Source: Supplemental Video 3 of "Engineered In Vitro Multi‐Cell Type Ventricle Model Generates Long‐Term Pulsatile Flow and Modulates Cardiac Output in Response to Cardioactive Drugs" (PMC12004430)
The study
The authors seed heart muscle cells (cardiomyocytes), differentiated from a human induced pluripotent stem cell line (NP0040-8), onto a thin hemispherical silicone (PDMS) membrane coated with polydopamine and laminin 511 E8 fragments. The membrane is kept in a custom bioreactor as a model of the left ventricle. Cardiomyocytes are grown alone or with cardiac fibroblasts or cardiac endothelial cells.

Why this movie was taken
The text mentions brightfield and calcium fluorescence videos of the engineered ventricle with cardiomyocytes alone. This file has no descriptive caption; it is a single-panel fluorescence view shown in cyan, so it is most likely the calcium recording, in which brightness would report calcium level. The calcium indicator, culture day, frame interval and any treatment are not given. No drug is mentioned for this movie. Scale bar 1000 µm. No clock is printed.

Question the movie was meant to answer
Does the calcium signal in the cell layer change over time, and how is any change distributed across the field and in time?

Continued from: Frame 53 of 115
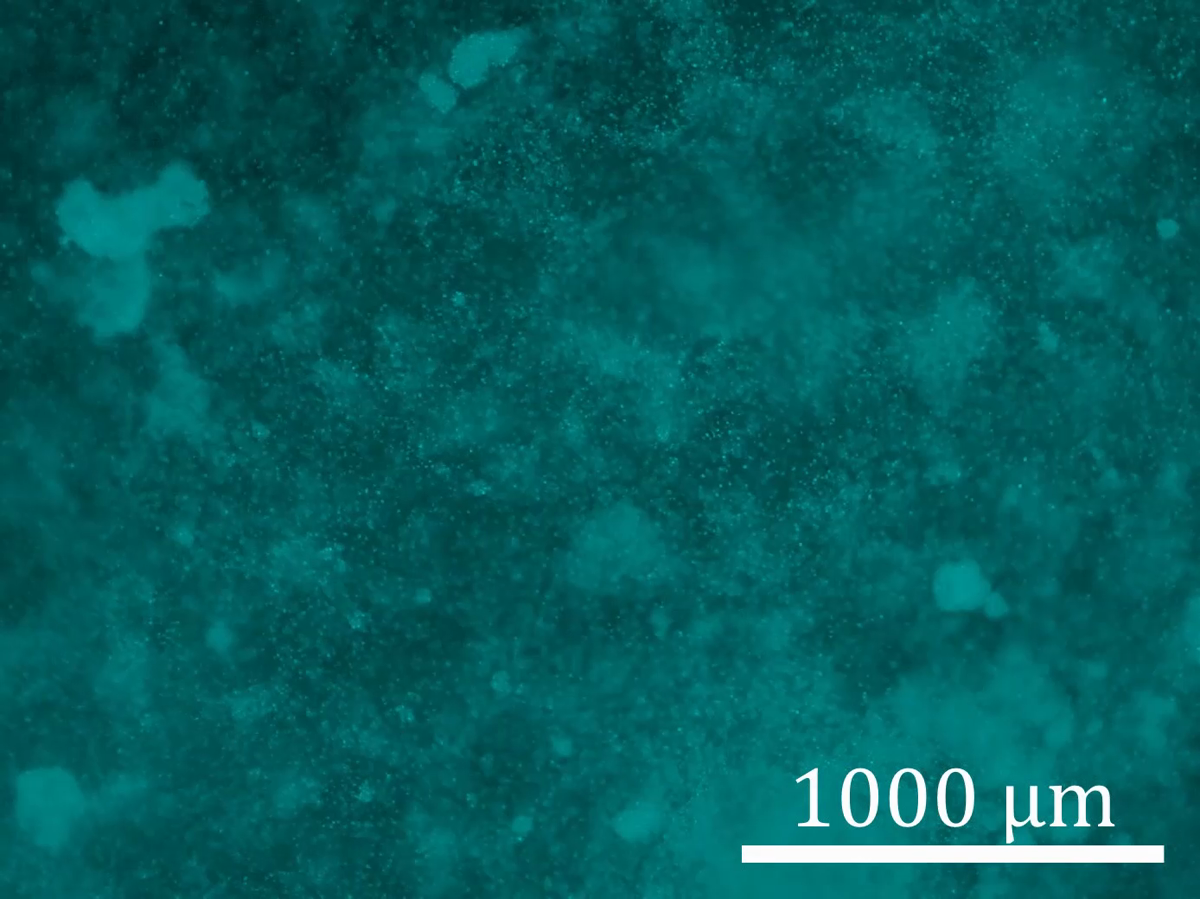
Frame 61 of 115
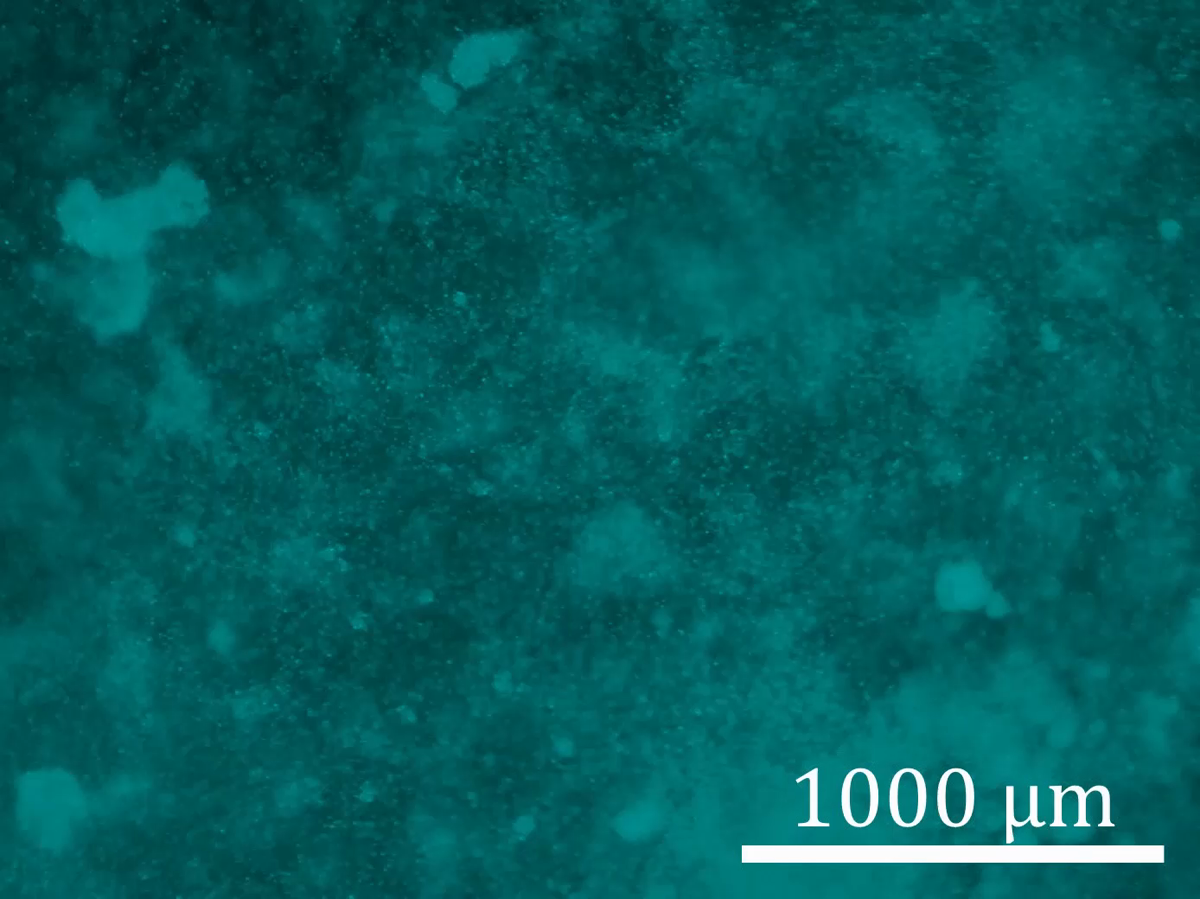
The cardiomyocyte layer starts a third beat. It stays nearly still through frame 60, then at frame 61 clusters in the middle and far side shift 2 to 5 µm away from the large aggregate, in one direction, while that aggregate and the patch just below it stay within about 1 µm. The small size suggests that this picture catches the start of the stroke.

Onsets seen near frames 37, 49 and 61 lie about 12 frames apart, a regularity that fits pacemaker-like firing, although a regular outside drive could match it. Many nuclei smear or fade at the same moment. Compression may exaggerate that, but the clusters' displacement is real movement and repeats the first step of the two earlier beats.

The outward pull is probably crossbridge force in cells on the far side or beyond this view, passed on through the flexible membrane. The calcium transient that would trigger it is not visible with a nuclear stain.

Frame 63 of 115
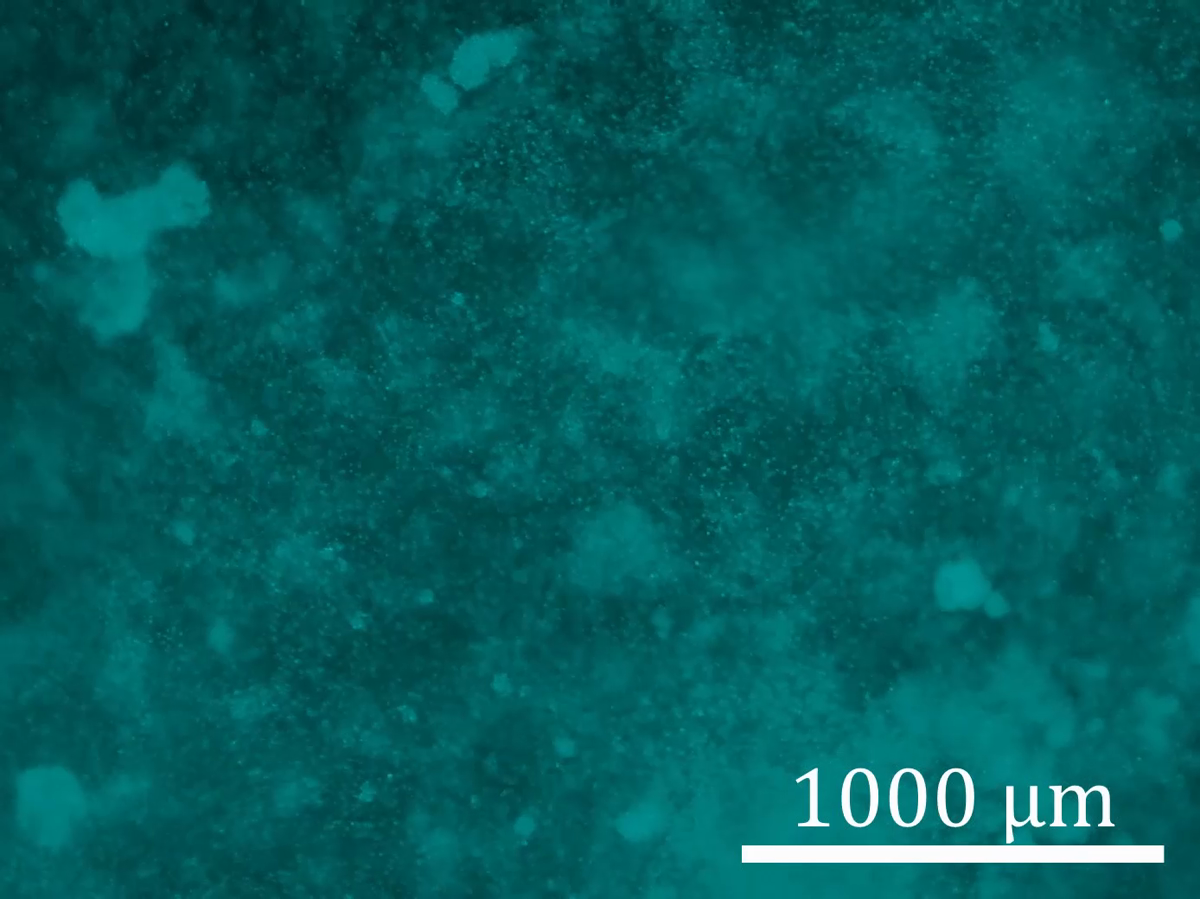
The third beat moves from its outward stroke into the inward phase seen before. Frame 62 repeats frame 61; by frame 63 clusters just below and beyond the large aggregate have shifted about 5 to 9 µm toward that aggregate's side, past their resting place, while the cluster at the far margin has gone another 3 µm outward, to about 8 µm from rest. The rounded and lower-corner aggregates move only 3 to 5 µm, and the large aggregate barely at all.

The sheet is therefore not yet relaxing as a whole: its far margin is still being pulled out while the tissue nearer the large aggregate is drawn the other way. Cells in these regions may shorten at slightly different times, or one region may be passively dragged or rebound past rest. Either way the layer between them is stretched.

The nuclei remain blurred, no sharper than at the onset, which fits tissue still in motion.

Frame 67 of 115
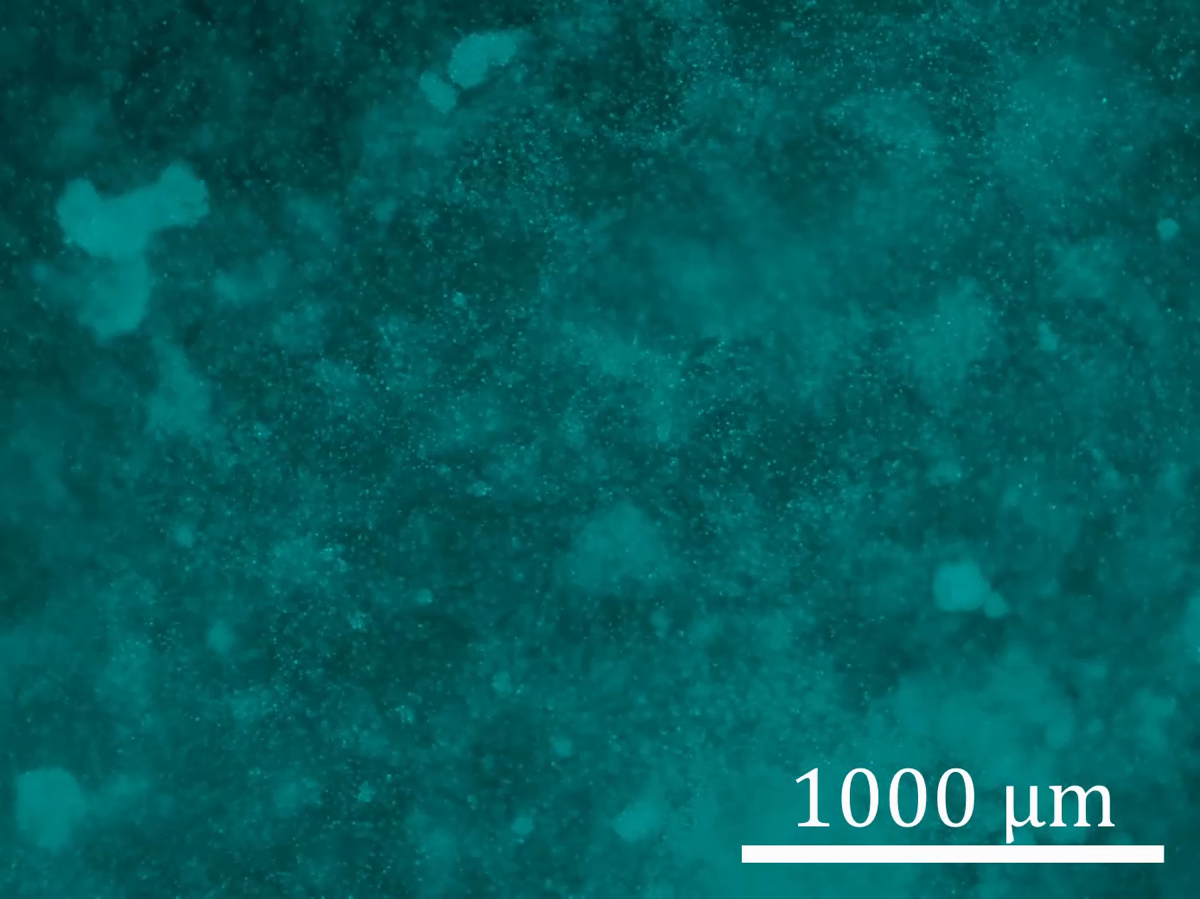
The cardiomyocyte layer relaxes and settles after its third beat. The cluster at the far margin springs back about 7 µm to rest by frame 64, while clusters below the large aggregate reach their largest shift toward its side, 8 to 9 µm past rest. By frame 66 those clusters have swung back by 6 to 9 µm, away from the large aggregate's side, and by frame 67 most tissue is within about 3 µm of its starting position. The large aggregate stays almost fixed.

The far margin again relaxes before the tissue near the large aggregate, as in the second beat. Crossbridges detaching at different times, or a suspended membrane settling after overshoot, would explain it; an outside drive on the membrane remains possible.

Nuclei below the large aggregate keep sharpening through frame 67, after most movement has ended. Less motion blur cannot fully explain this, so slow refocusing of the membrane or compression recovery is more likely. The displacements are better evidence of beating than the smearing.

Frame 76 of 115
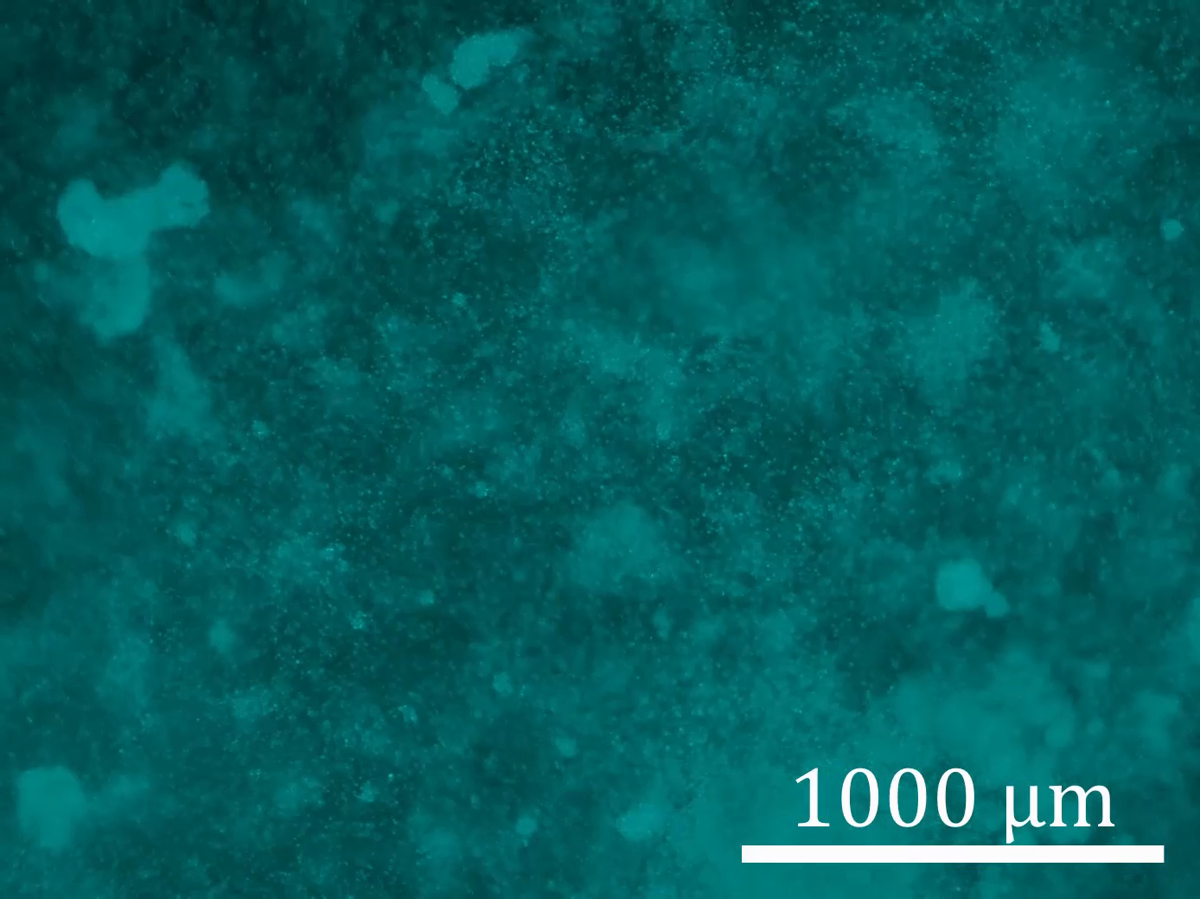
The cardiomyocyte layer rests almost unchanged through frame 75, then starts a fourth beat at frame 76. The cluster at the far margin moves about 9 µm farther from the large aggregate and clusters in the middle of the field 2 to 4 µm, while the rounded aggregate shifts by only about 2 µm and the large aggregate barely. Many nuclei lose definition or become short streaks. This repeats the outward first step of earlier beats, as expected if shortening cells pull the suspended membrane.

The onset appears 15 frames after the last one instead of 12, but the beat need not have slowed that much. About three in ten frames only repeat the picture before them, so onsets can be placed only to one or two frames, and frame 61 caught its stroke earlier than frame 76 does. Allowing for this, the beats so far are nearly evenly spaced, as expected of steady pacemaker-like firing or of a steady outside drive.

A nuclear stain cannot show the calcium rise expected before contraction.

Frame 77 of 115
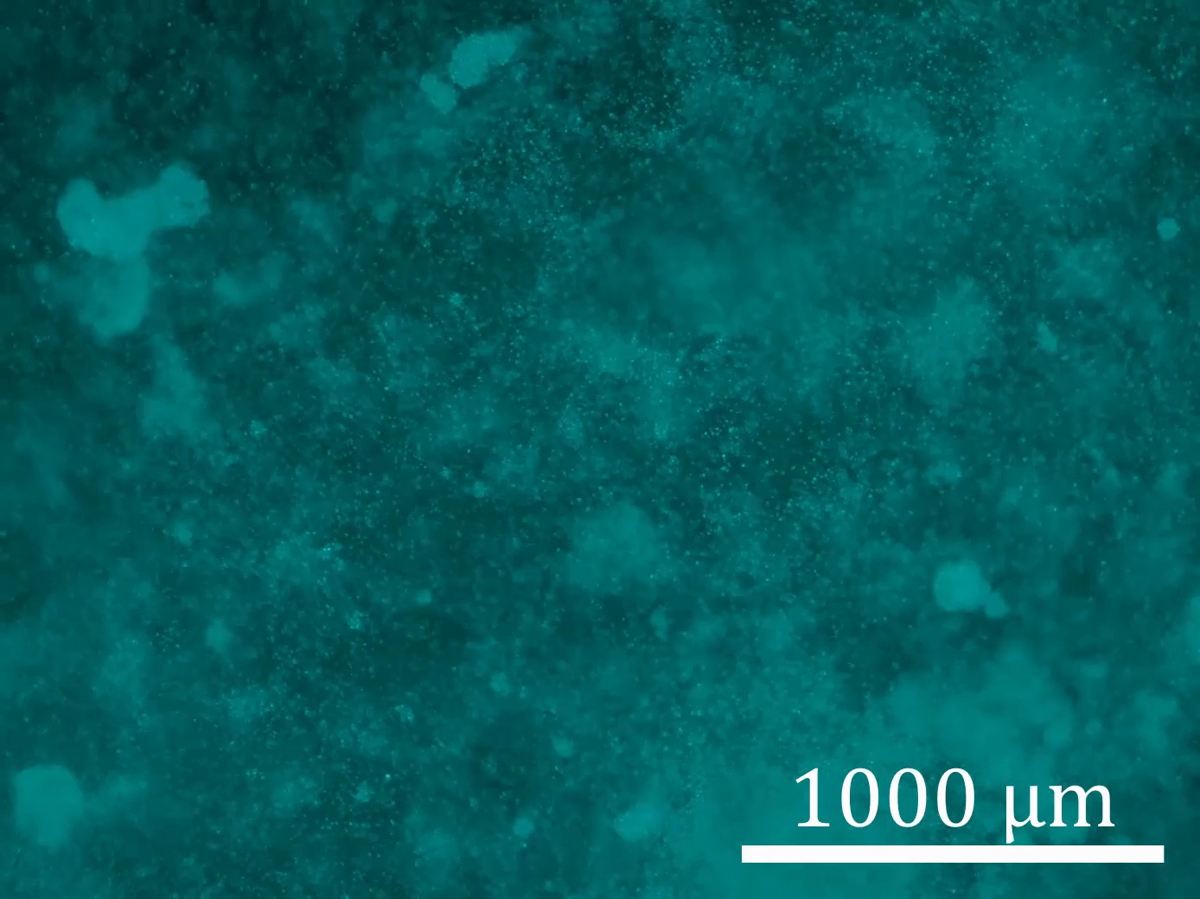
The fourth beat switches within one frame from its outward stroke to the inward phase. The cluster at the far margin returns about 9 µm to near rest, and clusters below and beyond the large aggregate move 6 to 9 µm toward its side, ending 4 to 9 µm past their resting place. The rounded and lower-corner aggregates move less, about 3 to 5 µm. Some nuclei regain discrete outlines.

The far margin's return fits recoil as crossbridges detach, once SERCA and the sodium-calcium exchanger have lowered calcium. The tissue near the large aggregate is doing something else, since it is displaced past rest: cells there may shorten later, or the suspended membrane may rebound. An outside drive could move both.

The large aggregate stays almost fixed, so the tissue between it and the patch below must shear. The aggregate may sit in stiffer tissue or near a point of little motion, and this makes a rigid stage shift unlikely. Hoechst cannot show whether calcium is falling.

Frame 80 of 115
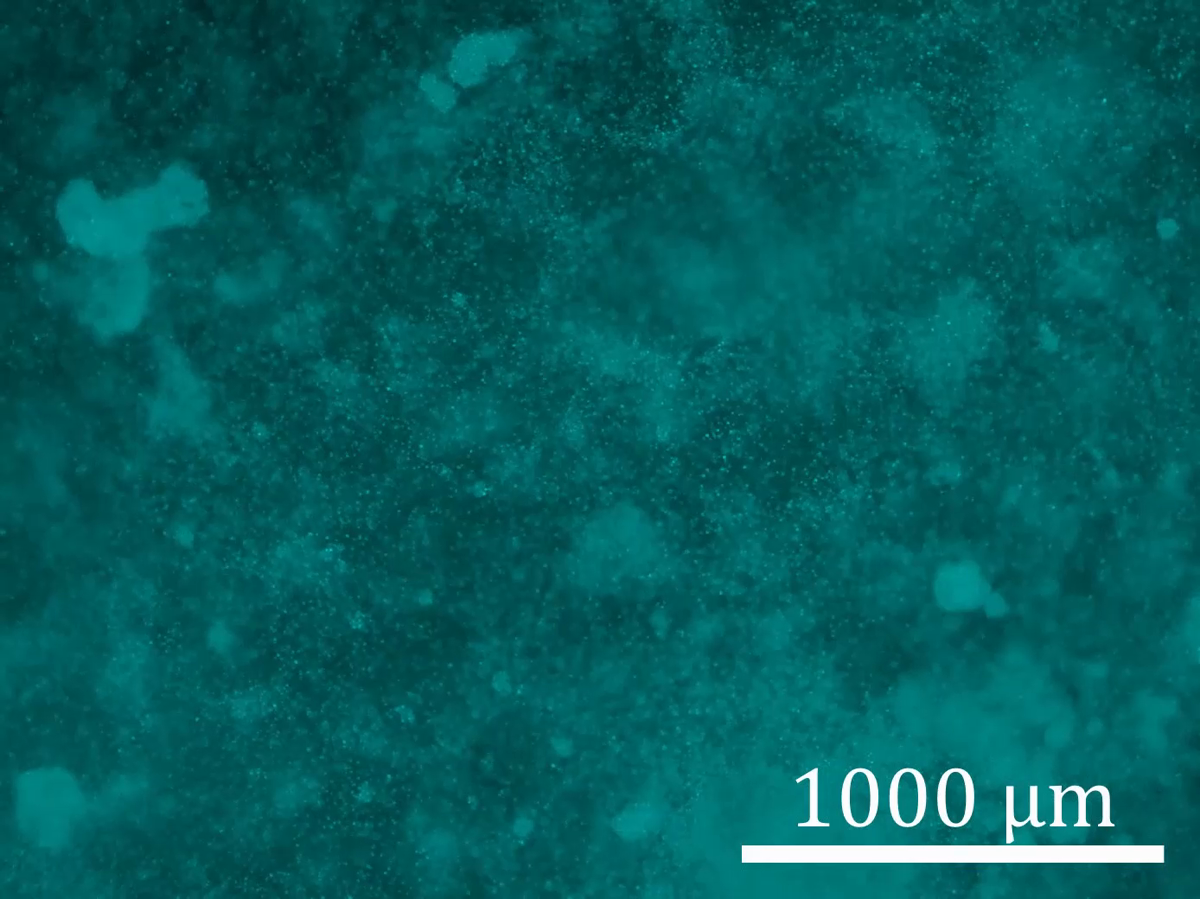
The cardiomyocyte layer settles after its fourth beat. Clusters below the large aggregate, which had been drawn about 9 µm past rest toward its side, move back 6 to 9 µm, much of it by frame 79, and are at rest by frame 80. The lower-corner aggregate returns by about 3 to 4 µm, while the rounded aggregate and the far margin, already near rest, stay nearly still.

The same order followed the earlier beats: the far side comes to rest first and the tissue near the large aggregate a little later. A delayed release of crossbridge tension near the large aggregate would do this, and so would rebound and settling of a membrane held only at its edges. Differences in tissue stiffness could add to either, and an outside drive is not excluded.

Nuclei sharpen by frame 80 and the gaps between them darken slightly, as expected from less motion, refocusing or compression recovery. Relaxation is read from position, not from the brightness of a DNA stain.

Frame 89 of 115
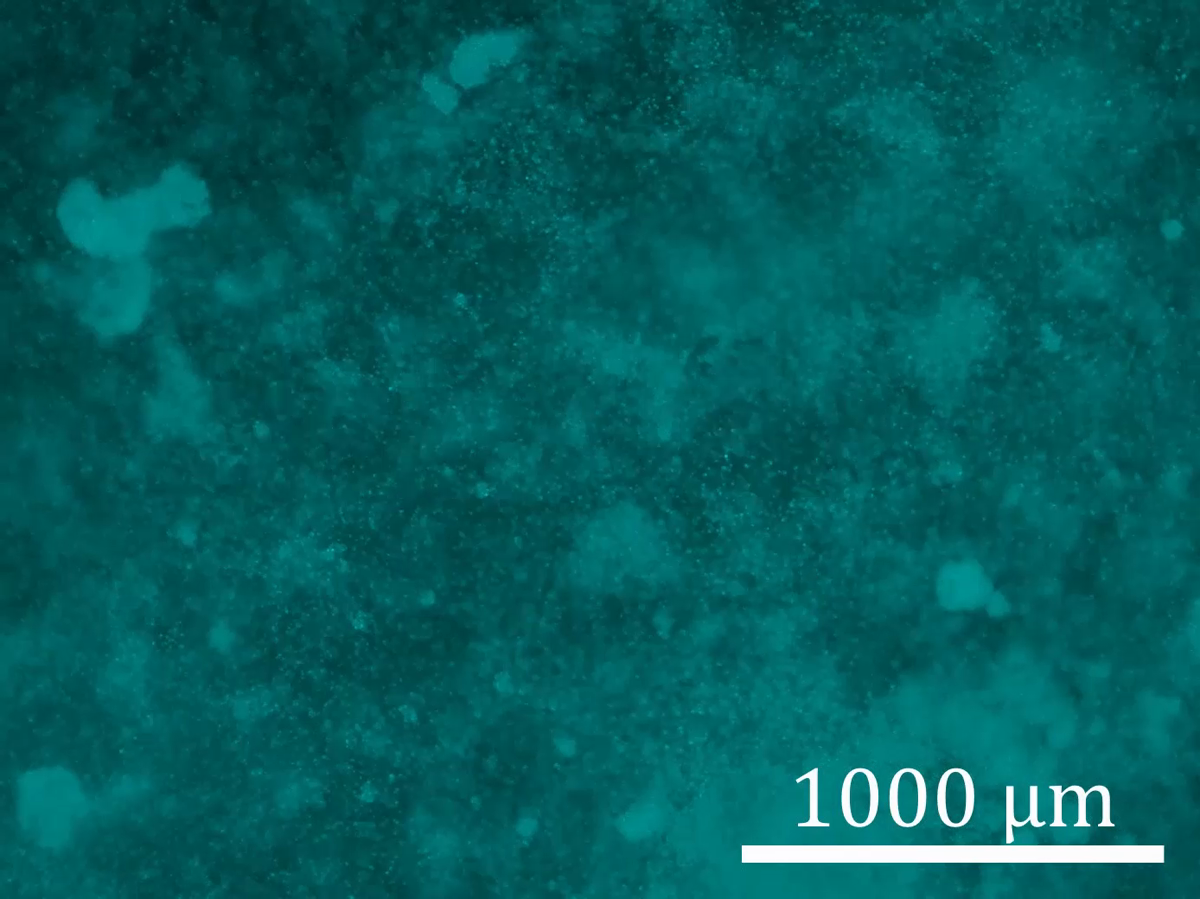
The cardiomyocyte layer rests through frame 87, then starts a fifth beat by frame 89. Clusters on the side away from the large aggregate shift together away from it: about 10 µm at the far margin, 3 to 4 µm in the middle of the field, and 3 to 5 µm for the rounded aggregate, with about 2 µm for the lower-corner aggregate. The large aggregate and the patch just below it move about 1 µm or less, so the sheet stretches, as expected if shortening cells on the far side or beyond this view pull on the suspended membrane.

This onset follows the last by about 13 frames. Since repeated frames blur each onset by one or two frames, the beats are consistent with one steady rate, with no clear pause before the fourth. Spontaneous pacemaker activity would give this, as would a regular outside drive.

The nuclei blur and lose contrast as the tissue moves. The calcium rise that normally precedes shortening lies outside what a DNA stain can show.

